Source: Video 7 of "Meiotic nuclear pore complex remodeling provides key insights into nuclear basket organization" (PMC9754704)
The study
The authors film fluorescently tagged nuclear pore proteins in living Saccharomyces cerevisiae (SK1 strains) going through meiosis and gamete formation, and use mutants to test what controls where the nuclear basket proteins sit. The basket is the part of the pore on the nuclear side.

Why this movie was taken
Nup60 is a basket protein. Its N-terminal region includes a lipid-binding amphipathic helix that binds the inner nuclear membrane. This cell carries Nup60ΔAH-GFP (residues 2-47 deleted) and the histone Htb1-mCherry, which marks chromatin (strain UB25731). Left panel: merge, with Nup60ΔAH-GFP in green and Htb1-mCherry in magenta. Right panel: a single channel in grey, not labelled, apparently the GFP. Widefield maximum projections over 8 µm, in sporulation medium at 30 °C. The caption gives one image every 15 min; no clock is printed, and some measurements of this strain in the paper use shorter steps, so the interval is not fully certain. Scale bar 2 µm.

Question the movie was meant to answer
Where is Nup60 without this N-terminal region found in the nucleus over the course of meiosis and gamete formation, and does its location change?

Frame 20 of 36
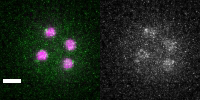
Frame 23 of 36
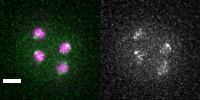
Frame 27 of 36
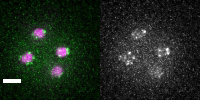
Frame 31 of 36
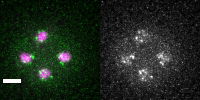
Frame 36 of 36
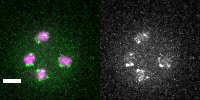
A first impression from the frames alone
Nup60 without its membrane helix returns late and only partly to the gamete nuclear margins. Seen: GFP is mostly diffuse over the four nuclei through about frame 20. From frames 22-24 discrete foci stand out at or just beyond the Htb1 edge, and by frames 32-36 they are brighter and more peripheral, though no nucleus has a full rim. Known: intact basket proteins largely return within about 30 min of anaphase II. Inference: a second, slow, helix-independent route to the envelope becomes available in maturing gametes. Candidates are dephosphorylation of Nup60, new pores offering free sites, or basket partners arriving first. The background asks about location but does not predict late recovery.

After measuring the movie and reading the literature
Helix-less Nup60 slowly forms spots in gamete nuclei
In the two yeast cells examined, a nuclear pore protein whose membrane-binding helix was broken stayed mostly spread through the four gamete nuclei for hours after meiosis, then gathered into a few bright spots, somewhat more often near the nuclear edge, without rebuilding the even ring that the normal protein forms early.

In budding yeast meiosis the basket protein Nup60 leaves the pores in meiosis I, and intact basket proteins are back on gamete nuclei within about 30 min of meiosis II (PMC6711709). The movie asks what happens without Nup60's membrane-binding helix.

The decisive test, overlap with a core pore protein or with Mlp1, cannot be run on these movies. What can be counted is this. The mutant protein is mostly spread through the four gamete nuclei for about three hours after anaphase II; then foci accumulate gradually, from 0.9 per nucleus (frames 13-16) to about 3.4 (frames 29-36), against at most 0.2 from simulated noise. All 4 nuclei of this cell show the rise. In the I36R point mutant, 3 of 4 do. Histone signal stays flat, so focus and compaction do not explain it. At 15 min per frame the clear foci come 3.5-4 h after anaphase II.

Return to the margin is real but modest. Late foci lie at the edge in 60% of cases against 50% expected from the chromatin profile; intact Nup60 reaches 81-88%. The rim is about half covered. The centre brightens too, and nuclear GFP rises about 1.6-fold, so this is partly accumulation. In I36R rim/centre barely moves. Fig. 7C and D, as single z-slices, do show foci at nuclear margins.

Both mutants lack a working helix, so whatever gathers the protein does not need it. That is not surprising: before meiosis the same mutant sits largely at the rim, presumably through the helical region that binds the pore core. Slow recovery of this old route is my first choice, narrowly. Core nucleoporins look evenly placed in this mutant while Nup60 is in few spots, so new pores alone fit poorly. Mlp1 forms bright puncta in the same background, so Nup60 may instead be joining abnormal basket clusters. Dephosphorylation, new pores and partners as triggers are all untested.

The paper's text says the nucleoplasmic pattern persisted through gamete formation, and its measurements stop 10 min after anaphase I. But Fig. 7C prints this cell diffuse at 240 min and focal at 480 min, and a reviewer pointed to those last frames as clustered pores. So the images are in print; what is left is the time course, and a qualification of 'requires its AH'. Two-colour films with a core nucleoporin and with Mlp1, in many cells, would settle it.

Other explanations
1. Abnormal clusters of Nup60 with Mlp1/Nup2 in or beside the envelope, not pore docking: about 37%. For: only modest edge enrichment; Mlp1 forms few bright persistent puncta in the same background (V9; Fig. 8E,F). Against: Mlp1 foci are fewer and brighter (1.4-2.5 per nucleus, amplitude ~80, against ~3.4 and ~60) and present earlier. No two-colour data.
2. Clustered pores or a pore-assembly defect marked by Nup60: about 8%. Raised by reviewer 2 for these panels; the authors' core nucleoporin images show no gross clustering, at limited resolution.
3. More protein only, making a constant focal fraction visible: about 8%. Nuclear GFP rises ~1.6x and the centre also rises; against, rim/centre and edge fraction rise in the main movie, and foci rise in I36R without clear intensity gain.
4. Artefact (focus, noise, Htb1 shrinkage, bleaching): about 2%. Flat red channel and noise simulation argue against.

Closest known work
Nearest: PMC9754704 (source, opened). Same cell and same late foci printed in Fig. 7C/D; a reviewer calls them clustering. Left as new: only the time course (gradual onset ~3-4 h after anaphase II, increasing foci) and the statement that recovery is partial and not absent.
PMC6711709 (opened, passages): intact basket proteins return to gamete nuclei within 30 min, and some core nucleoporins reappear around gamete nuclei; no helix mutant.
PMC13490735 (opened, passages): Nup60 uses several motifs to bridge Mlp1 to scaffold and envelope; Mlp1 can assemble without Nup60 in part, otherwise forms nucleoplasmic foci; vegetative cells.
PMC9071577 and PMC9020822 (abstracts only): Nup2/Nup60 in meiosis; basket loss via Nup60 acetylation in ageing. Neither concerns late gametes.
Mészáros 2015 and Cibulka 2022: known only as cited, not opened.

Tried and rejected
Simple rim/centre ratio: noisy, same direction; replaced.
Focus drift, chromatin compaction, noise peaks, bleaching: rejected.
'At or just beyond the Htb1 edge' as the dominant position: not supported; only 29% of late foci lie outside, no more than chance, though that measure also fails on intact Nup60.
Strict bottom-nucleus-last order: only approximate.
Rim coverage across movies: unreliable, since Pom34 scored 0-12% despite visible signal; used only within a movie.
Tracking foci for mobility: not possible at 15 min. Colocalisation with core pores or Mlp1: no such movie.

